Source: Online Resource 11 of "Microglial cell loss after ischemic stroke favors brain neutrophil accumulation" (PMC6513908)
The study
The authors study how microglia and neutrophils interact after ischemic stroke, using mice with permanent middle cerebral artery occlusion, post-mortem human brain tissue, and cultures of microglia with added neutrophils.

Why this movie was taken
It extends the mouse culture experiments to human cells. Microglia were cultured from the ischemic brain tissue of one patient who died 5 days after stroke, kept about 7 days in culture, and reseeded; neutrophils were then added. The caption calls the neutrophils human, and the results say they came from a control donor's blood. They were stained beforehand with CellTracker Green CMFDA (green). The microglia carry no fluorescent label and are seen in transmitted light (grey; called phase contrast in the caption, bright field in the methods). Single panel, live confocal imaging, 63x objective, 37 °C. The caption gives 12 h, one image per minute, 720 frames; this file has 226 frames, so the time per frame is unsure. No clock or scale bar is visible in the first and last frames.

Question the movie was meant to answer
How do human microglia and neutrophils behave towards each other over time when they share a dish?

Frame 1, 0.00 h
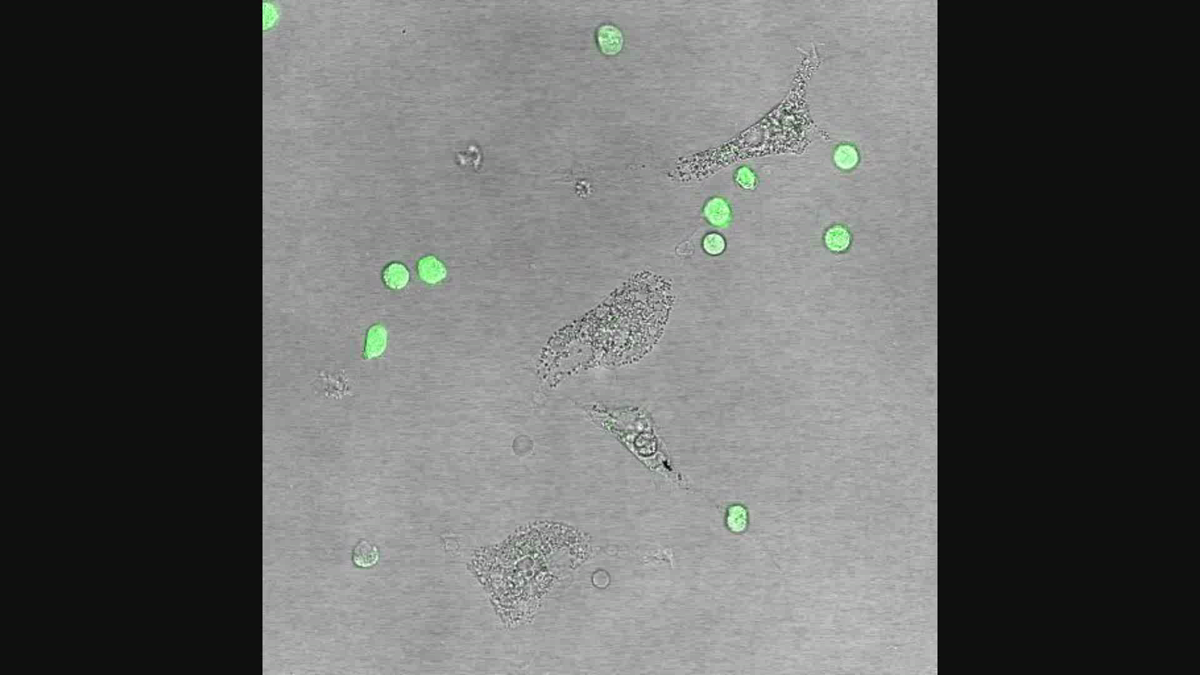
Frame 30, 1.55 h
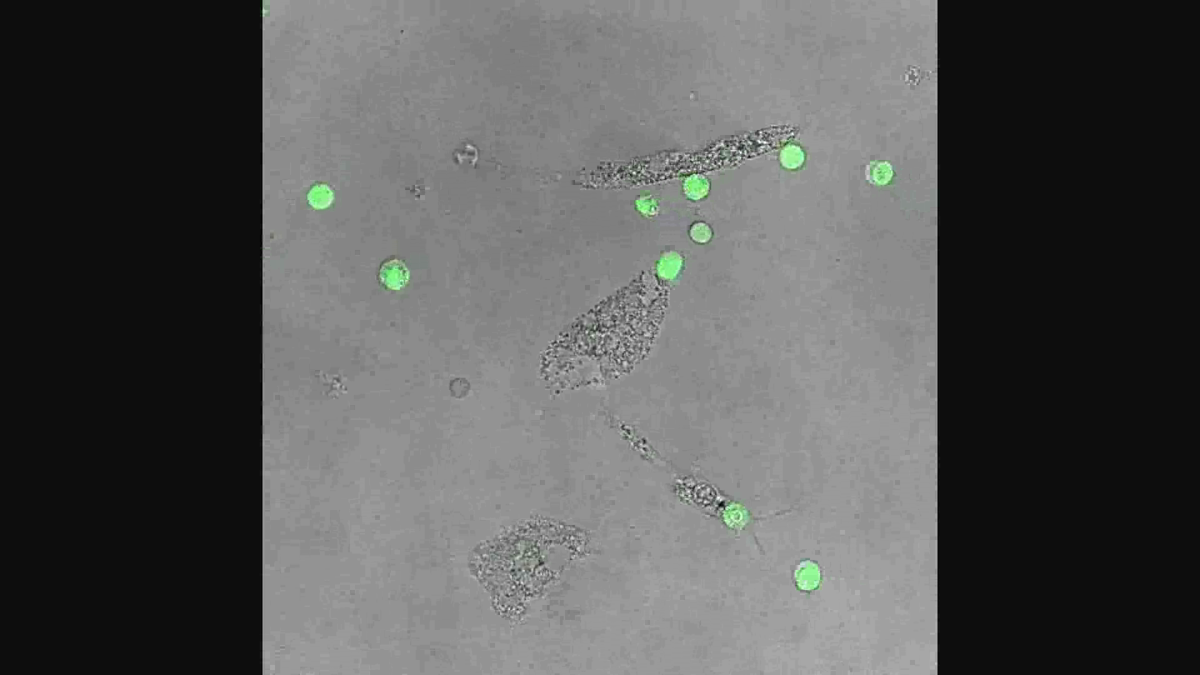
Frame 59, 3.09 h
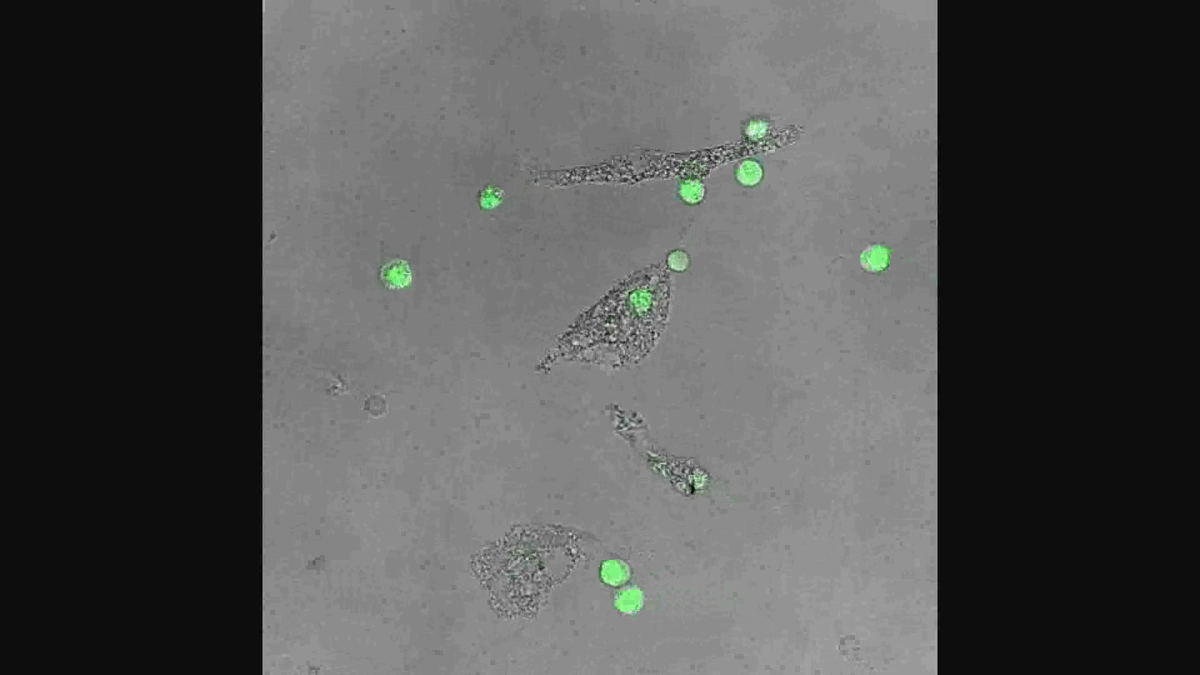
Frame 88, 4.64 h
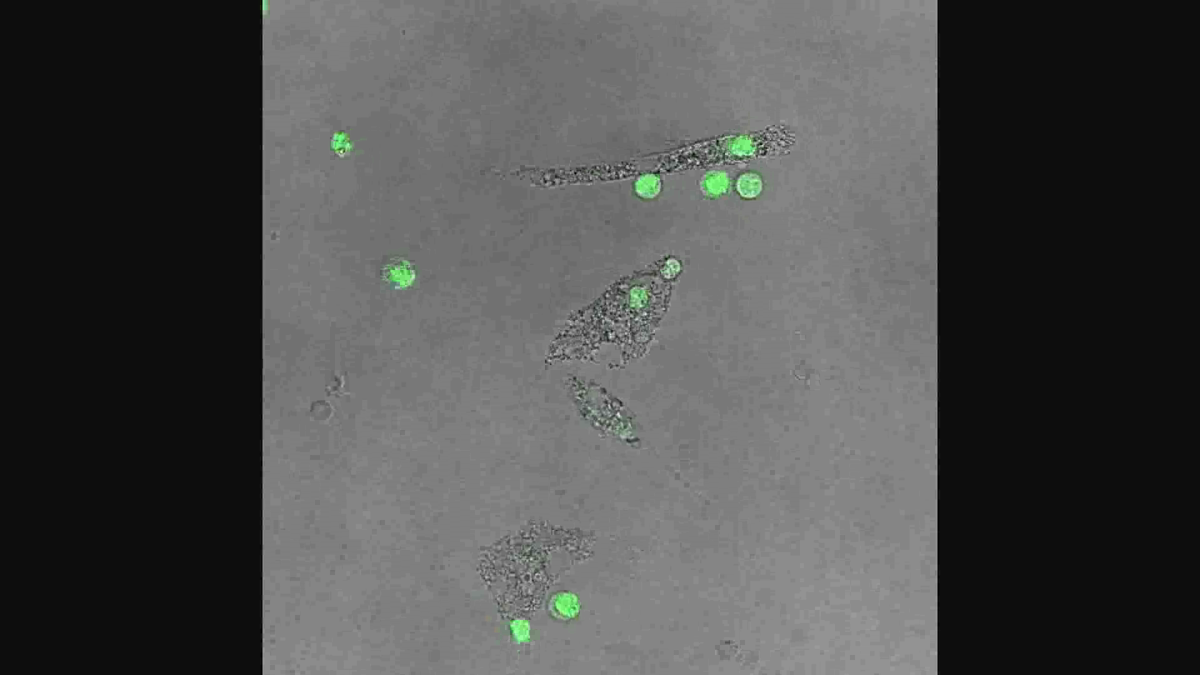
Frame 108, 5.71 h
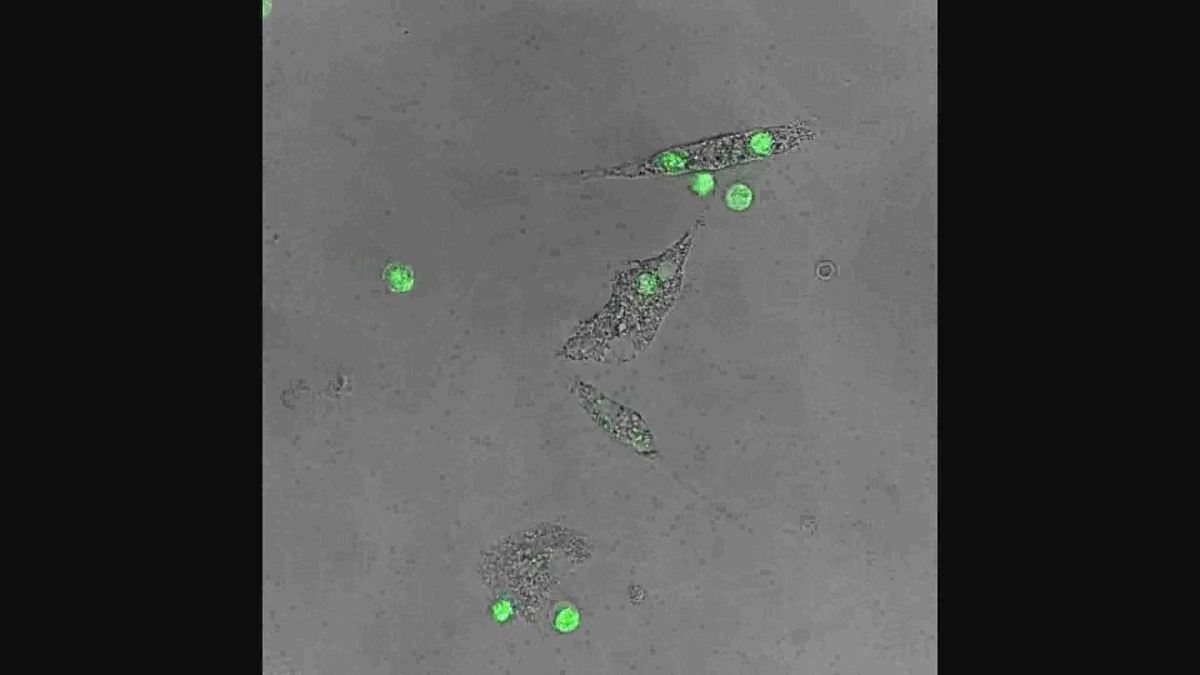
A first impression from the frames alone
Free neutrophils and unlabelled spheres share one direction of net travel across the field. SEEN: Across the contact sheets, almost every free neutrophil has net movement the same way. They enter at one side edge or the bottom edge and leave at the opposite side. This holds for the early group that leaves by about 2.7 h, the pair that reaches the lowest microglia, the arrivals at the uppermost microglia, the 7-8 h passer-by and the 11-12 h newcomer. At least two unlabelled spheres, which are probably not crawling, go the same way. A rod-shaped piece of debris and the microglia stay put, so stage drift is not the cause. The neutrophils are mostly round and slow. INFERENCE: Flow, a tilted dish or convection may deliver neutrophils to sticky microglia. Much of what the notes call roaming, chemotaxis or joining a group could be passive delivery followed by capture. A chemical gradient is possible for neutrophils but explains the spheres poorly. This changes the answer to the question: microglia may intercept neutrophils without attracting them.

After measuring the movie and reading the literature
Neutrophils and debris drift the same way
In this one movie, ten freely moving white blood cells and thirteen tracked stretches of unlabelled debris slid across the dish in the same direction at similar speed, so the cells' arrival at microglia cannot by itself be read as attraction.

No control in the material can settle the cause: there are no beads, microglia-free fields or rotated dish, and the mouse movies have no unlabelled reference. What can be measured is this one field.

Free neutrophils and unlabelled objects travel together. Ten of ten chosen neutrophil segments head up-left (mean 155 degrees, median 6.4 px/frame), and so do thirteen of thirteen chosen unlabelled segments (157 degrees, 6.0 px/frame; one runs level or slightly down), while attached debris and an attached neutrophil stay put. Without choosing segments, 45 of 60 green and 24 of 29 unlabelled fast windows point left. All six tracked green entries are at the right or bottom border and four listed exits at the left. The first reader's observation is real, and stage drift is excluded.

Not everything follows the stream. One neutrophil (G3) goes down-left onto the middle microglia; another (G9) hardly moves until the small microglia extends to it; others linger near microglia. A previously fixed ring moves rightwards, against the drift, to the tip of the upper microglia, perhaps pulled. Microglia therefore also act at short range.

Does attraction add to drift? A simple fit gives 1.2 +/- 0.4 px/frame towards the nearest microglia for neutrophils and 0.9 +/- 0.6 for debris, small beside a drift of about 5.6. The neutrophil value is nominally above zero, and the fit left out the four cells nearest microglia, so attraction is not excluded. Only an excess over debris is undetected. Two unlabelled objects stall near microglia, but another stalls far from any, so non-selective capture is a suggestion.

I infer that passive transport sets the common direction (about 75%). Flow, tilt and stage nudges remain unseparated; multiposition imaging makes nudges possible, and the absence of shared step fluctuations argues only against large irregular jolts.

The paper claims phagocytosis, which labelled cells inside microglia support, and does not claim attraction. Fig. 6g stamps match frame numbers in minutes, so this file probably shows the first 3.8 h, and the drift is about 2 um/min.

Movement with flow is a recognised confounder for neutrophils and chemotaxis chambers. The result is a useful caution about this movie, with no new biology shown.

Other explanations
1) Stage drift or registration: excluded by two fixed objects.
2) Chemotaxis to microglia or a field-wide gradient: does not explain debris sharing the heading; in the fit, 48% of neutrophil and 58% of debris windows move away from the nearest microglia. For: G3's off-drift path, and the non-zero fitted pull. About 12% as main cause of the direction; a modest added pull remains open.
3) Unlabelled objects are crawling unstained cells: look like rings and clumps, identity unproven. About 8%.
4) Which passive source: multiposition imaging with an immersion lens in an 8-well slide makes nudging possible. Step fluctuations are not shared (correlation -0.04 without injection, 0.36 with 4 px injected), which speaks against large irregular jolts only. Flow, tilt and equal small nudges are not separated.
5) Active microglial reach or pulling at short range: seen in 2 cases (G9, U0); explains capture, not the field-wide direction.

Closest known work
Source PMC6513908 (opened in passages): same movie, reports engulfment only. Nearest other, PMC11552338 (opened in passages): separates directed neutrophil movement from movement with the flow near thrombi; on fibronectin neutrophils mostly moved with flow. Same problem; differs by imposed flow and no microglia. PMC3001854 (opened in passages): bridge chambers keep the gap too small for fluid flow. PMC7231302 (search opening only): flow-free gradient chambers. What is left as new is only the caution for this movie, that debris shares the neutrophils' drift. Searches 24, 25, 29-32, 35, 36 gave no report of it for microglia-neutrophil cultures, but they were broad and returned mostly unrelated papers.

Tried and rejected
Template matching on microglia (shape change) replaced by fixed objects. Rayleigh p values overflowed to negative numbers and are not used. Shared-jitter test: none found, positive control detected. Automatic unlabelled border list not used. Claim that arrivals land on upstream sides was dropped as evidence: judged by eye, no chance expectation computed, and most neutrophils began on that side. Not run: attraction fit including G1, G3, G5, G9 and all short unlabelled tracks.

